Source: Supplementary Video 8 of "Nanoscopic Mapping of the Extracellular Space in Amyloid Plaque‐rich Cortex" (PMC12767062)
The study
The authors use shadow imaging and single-particle tracking to examine the extracellular space of the cortex, and how particles move in it, in APP/PS1 mice (an Alzheimer's disease model) and wild-type mice. Most tracking is done in acute brain slices.

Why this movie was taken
It belongs to a check of the slice work in the living brain. It shows the cortex of a wild-type mouse, filmed by 2-photon microscopy (840 nm excitation, red emission) through a 1.2 mm craniotomy over the somatosensory cortex. Qdot 655 nanoparticles (PEG-coated, carrying antibody fragments, about 34 nm hydrodynamic diameter) were placed on the brain surface for 5 min, then rinsed off. Recordings were made 20-40 µm deep. Single greyscale panel; bright signal is quantum dot emission, over detector noise. Cells are not labelled. Video 9 is described as having breathing frames removed and a rolling average applied; this one is not, so breathing movement may be present. Scale bar 10 µm. No clock is printed and the frame interval is not stated.

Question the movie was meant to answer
How do quantum dots behave over time in the cortex of a living mouse?

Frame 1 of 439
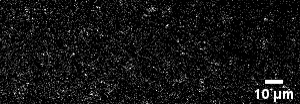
The tissue is the outermost cortex of a living wild-type mouse, and 20-40 µm down this should be superficial layer 1, just beneath the pia and the astrocyte endfeet of the glia limitans. Layer 1 is known to hold few cell bodies; dendritic tufts, axons and fine glial processes pack it tightly. Between their membranes runs the extracellular space, about a fifth of brain volume, a network of fluid- and matrix-filled gaps tens to hundreds of nanometres wide, through which ions, transmitters and waste diffuse.

A 34 nm quantum dot is close in size to the narrower gaps, so its movement tests their width and connectivity. The PEG coat should limit sticking. Dots that wander, stay confined or lodge in place would report open paths, small pockets or trapping, although binding or uptake by cells could also hold them still.

For now, the unlabelled cells are invisible, and only a sparse set of brighter points and a few hazy clusters rise above detector noise. Some are probably dots that have crossed from the brain surface, but one frame cannot separate them from noise or show movement. Persistence will be the test, allowing for quantum dot blinking and for breathing, which would shift all dots together.

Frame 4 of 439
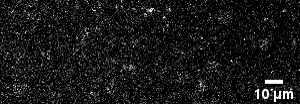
Several sources of emission are staying in place within the superficial cortex. The cluster at the upper centre, the hazy patches on the right and the ones lower in the field recur at nearly the same sites through all four frames, so they are real signal rather than detector noise. Most isolated bright points do not recur and are best read as noise, although quick or blinking dots could hide among them.

The patches are up to about 5 µm across, far too wide for one sharply focused 34 nm dot. They could be several dots held close together, dots slightly out of focus, or dots roaming a small pocket of extracellular space. Tissue autofluorescence is also possible, since there is no dot-free control here. Their internal speckle changes every frame, but photon noise and blinking could cause that, so confined diffusion is not yet shown. No patch clearly travels, and there is no obvious common shift from breathing.

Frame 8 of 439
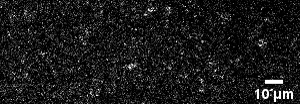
The brighter sources stay in place over these four frames, with no sign of dots travelling through the extracellular space. The upper-centre cluster, its smaller neighbour, the mid-field cluster and the right-hand patch all remain at their sites. They also show no clear common shift, so breathing is not evidently moving the tissue here.

This steadiness fits dots lodged in narrow gaps, bound to matrix or membrane, or taken up by cells, but it does not prove immobility. In earlier work in rat cortex, quantum dots of about this size diffused roughly a hundred times more slowly than in free fluid, so mobile dots could look still over a few frames, depending on the unstated frame interval.

The right-hand patch looks tighter and brighter at the end, probably from blinking, photon noise or a slight focus change. The lower patches are less steady than I described: the lower-left one is hard to separate from noise after frame 4, and its fading does not show that dots left.

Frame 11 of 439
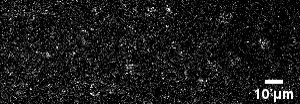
The superficial cortex still holds its quantum dot signal at fixed sites, and no source can be followed travelling through the extracellular space. The upper pair, mid-field cluster and right-hand patch all persist. The mid-field cluster becomes dimmer and more diffuse by frame 11 while the upper pair keeps its position, so tissue movement in the image plane does not explain it. Blinking, photon noise or slight local defocus could, and so could dots rearranging within a small volume.

A fainter site in the left mid-field also recurs. Its brightest part jumps back and forth by 2-3 µm with no steady direction, as dots confined to a pocket might, but several blinking dots or noise would look the same. A lower-left patch is also visible, weakest in frame 10. If it is the one I thought was fading into noise, its signal is intermittent rather than lost.

Longer observation is needed to tell slow diffusion from trapping.

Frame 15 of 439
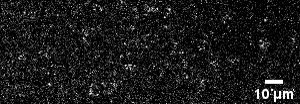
The tissue itself appears to move briefly in this interval, carrying the focal plane away from part of the quantum dot pattern and back. Through frame 12 the familiar sites are present. In frames 13 and 14 the mid-field cluster disappears and the right-hand patch weakens, while a different cluster appears nearer the middle of the field. By frame 15 the original sites are back in place and the new cluster is no longer distinct.

Separate dots diffusing or blinking would be unlikely to vanish and return together, so a breathing movement, mostly in depth, is the probable cause. The upper pair stays visible throughout, perhaps because the tissue tilted or because lines scanned at different times caught different displacement. This revises my earlier view that breathing was not evident.

The return suggests that the dots moved with the surrounding cells and matrix, as retained particles would. Slow diffusion within each site remains possible.

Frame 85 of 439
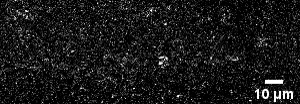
The superficial cortex has held its main quantum dot sites for about 70 frames, although the tissue is displaced roughly every 14 frames. Between displacements, the upper pair, mid-field cluster, right-hand patch and lower-left patch still lie within about 1.5 µm of their opening positions. Such stability strengthens the case for retained particles, perhaps lodged in narrow extracellular gaps, bound to matrix or taken up by cells. Movement below that scale would be hidden.

The displacements near frames 13-14, 27-28, 42-43, 56-57, 71-72 and now 85 are evenly spaced, which makes breathing more likely. In the current frame the mid-field and lower-left sites vanish and a compact cluster appears nearer the middle, within about 2 µm of where it lay in frames 13-14. The tissue probably carries another plane, with its own trapped dots, briefly into focus.

The upper pair stays this time, but it is not anchored: at frames 42-43 the upper and middle sites are lost while the lowest remain, and at 57 and 72 almost the whole field is lost. That changing split favours line-by-line scanning catching a brief displacement partway through the frame over a fixed tilt.

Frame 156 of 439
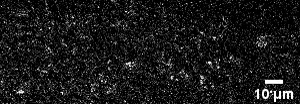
The quantum dots in this superficial cortex still look retained rather than migrating. The right-hand patch lies within about 1 µm of its frame 85 position, and the mid-field cluster, out of view then, holds its site from frame 144 to 156.

The tissue's repeated displacement also tests a second plane. At frames 128 and 142 the compact cluster near the middle returns within about 1 µm of its frame 85 site, so its dots probably stayed in place too. It is absent at frames 100 and 114, when this region is scanned in the middle of a displacement, so it probably lies in an intermediate plane that the tissue passes through. The cortex then springs back, restoring the first set of sites by frame 144, as elastic tissue would if breathing moved it.

At frame 156 the upper pair is missing while most lower sites persist, the reverse of frame 85. This changing split fits scan timing rather than fixed tilt. Trapping, binding and cell uptake remain indistinguishable, and micrometre-scale diffusion within each site would be hidden.

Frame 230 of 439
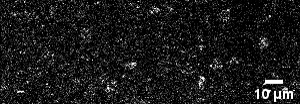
The superficial cortex is moving on a regular beat while its quantum dots stay put. The displacements so far, from frames 13-14 to 228-229, are spaced about 14.4 frames apart, which separate diffusing or blinking dots could not produce. Breathing is the likely pacemaker. If this mouse breathes once or twice a second, as is common under anaesthesia, retention has been followed for perhaps 8-16 seconds.

Between beats the same sites return. The right-hand patch, mid-field cluster and lower-right cluster lie within about 1 µm of their frame 156 positions, and the upper pair is back. At frame 228 only the upper sites are replaced, at 229 nearly all are lost, and by 230 they have returned except in the lowest part of the field. Across the beats, partial losses fall at the top or the bottom exactly as a frame scanned alternately down and up would catch one displacement lasting about 1.3 frames. A streaked upper-left site recurs at its frame 156 position, so dots in the displaced tissue also seem held.

Averaged over the rests, the patch at the upper right is steadily ring-like, about 6-7 µm across with a dim centre, so noise does not explain it. Dots could surround a small structure, though an out-of-focus source could look similar.

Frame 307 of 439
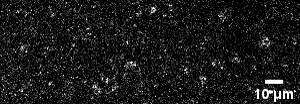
The cortex is still rocking briefly with each beat and springing back, and its quantum dots remain held after about twenty beats. In the latest cycle, the sites are in place at frame 300. At frame 302 the mid-field and lower sites are lost, and a faint cluster shows nearer the middle. By frame 303 the sites have returned. A short excursion followed by a long rest resembles breathing in an anaesthetised mouse, where inspiration is brief, more than a heartbeat, though the frame interval is needed to be sure.

At rest, the mid-field cluster, right-hand patch and lower-right cluster lie within about 1 µm of their frame 230 positions. The mid-field cluster keeps its elongated outline while its internal speckle flickers, so net spread is not evident.

The lower-left group sits several micrometres from its frame 230 position, but holds its three-part arrangement before and after the excursion. Frame 230 probably caught this region still displaced, so I would not call it migration.

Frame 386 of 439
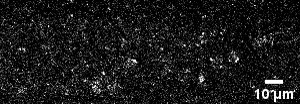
The cortex keeps to its roughly 14-frame beat, and most quantum dot sites are retained after some 27 beats. Displacements at frames 372 and 386 fall on the rhythm set at frame 302, as steady breathing would. After the first, the tissue is back by frame 374 and rests through frame 384, with the right-hand patch, mid-field cluster and lower-right cluster within about 1 µm of their frame 307 positions. In the current frame the upper sites are displaced while the lower ones remain.

The main lower-left patch also holds its site, supporting my reading that frame 230 caught it displaced. Two sites change form more lastingly. The lower-right cluster tightens from an elongated patch toward a compact spot. In the small companion above the lower-left patch, the lower part fades near frame 340 while the upper part persists, moving its centre by about 2 µm. A slow change in depth could do this, and so could dots redistributing within a site.

A compact, very bright source at frame 372 also appeared during the displacements at 315-316, 330, 344 and 358, within several micrometres of the same place, and not at rest. It is therefore probably held in the displaced tissue rather than passing by chance. Retention is clear, but its mechanism is not.

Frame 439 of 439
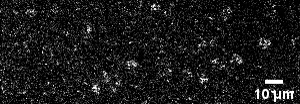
The living cortex is still rocking with each probable breath at the end, and its quantum dots remain locally held. The latest beat falls on rhythm. The sites are in position at frame 429, nearly all are lost at 430 and they are restored by 432, then hold to the end. The mid-field and lower-right clusters finish within about 1 µm of their frame 386 positions.

Over the whole recording, however, the resting pattern has crept. The upper pair, mid-field, lower-right and lower-left sites finish about 2-3 µm from where they began, all in much the same direction, and the right-hand patch about 1 µm. A shared direction suggests slow drift of the tissue or its mounting, carrying the dots along, rather than dots diffusing separately.

At frame 430 the compact, very bright source appears again during displacement. Its distance from the lower-left patch varies from beat to beat by several micrometres, so their closeness here does not show that it is the patch's own dots in sharper focus. The lower-right cluster has narrowed from a long patch to a compact spot, as a slow focus change might produce, so the width of a patch need not measure an extracellular pocket.

The movie therefore supports retention over roughly 30 beats, but cannot separate trapping, binding and uptake, or exclude sub-micrometre diffusion or fast, dim dots.

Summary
The superficial cortex of the living mouse is packed with neuronal and glial processes. Quantum dots that cross from the surface can enter the fluid- and matrix-filled gaps between them. Sparse groups of signal recur from the first frames, and no source can be followed travelling from site to site. From frames 13-14 to 429-431 the tissue is displaced 30 times, every 14.4 frames on average, for about 1.3 frames each time (9% of the cycle). Breathing is the probable pacemaker: short excursions separate long rests, and the same sites return after each one. Which part of the field is lost follows scan timing, as expected if successive frames are scanned down and then up. The displaced pattern matches the resting one best when shifted about 3-4 µm sideways, and partly different sources appear, so the tissue moves both in the image plane and in depth.

Beneath this rhythm the resting pattern creeps slowly in one direction, by about 1-3 µm over the movie. The dots are retained locally, but the tissue around them is not perfectly still.

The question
Partly answered. Most resolvable quantum dot signal stays local for all 439 frames. Frames 13-14, 85, 372 and 430 show tissue displacement rather than dots leaving. Sources seen only during displacement recur too: one cluster near the middle returns within about 2-3 µm of the same place from frame 13 to 415, so dots in that plane also seem held. The mid-field cluster moves 1-2 µm, much as its neighbours do, and its overall width hardly grows. Its sub-bands change, notably after frame 350, but its centre does not reverse, so this looks like internal redistribution, blinking or focus change. Away from the sites, about 8% of brief bright points recur within 1.7 µm in the next frame, against 2% at long delays. A few short-lived, blinking or mobile dots may therefore be present, but none can be tracked. Without a frame interval, single-dot resolution or a dot-free control, the movie gives no diffusion rate, cannot separate trapping, binding, uptake or autofluorescence, and could miss fast dots.

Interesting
First, the creep is shared but uneven. The upper pair, lower-right and lower-left sites move about 3 µm, the mid-field cluster about 2 µm and the right-hand patch about 1 µm, all broadly the same way. Slow tissue deformation or mounting drift is likely (moderate confidence); changing focus may add to it. Imaging labelled vessels or processes alongside the dots would show whether tissue moves with them.

Second, many sites brighten and sharpen, and the mid-field signal about doubles before levelling off near frame 370. Averages over equal numbers of frames show no rise in the number of sites, and some sites fade or shrink while others grow. A slow change in depth explains this mixture better than steady accumulation or uniform light-induced brightening, though neither is excluded (low to moderate confidence). Depth stacks before and after, with illumination varied, would test this.

Third, several patches are sharply bounded bodies about 6-7 µm across, and a few stay ring-like through averages of many resting frames before changing form. Noise cannot explain that. Dots may surround a small structure or lie inside or on a cell, but the lower-right site narrows from a long patch to a compact spot, so defocus may contribute (low confidence). Breathing-gated depth stacks with microglial, vascular and extracellular labels would distinguish these.

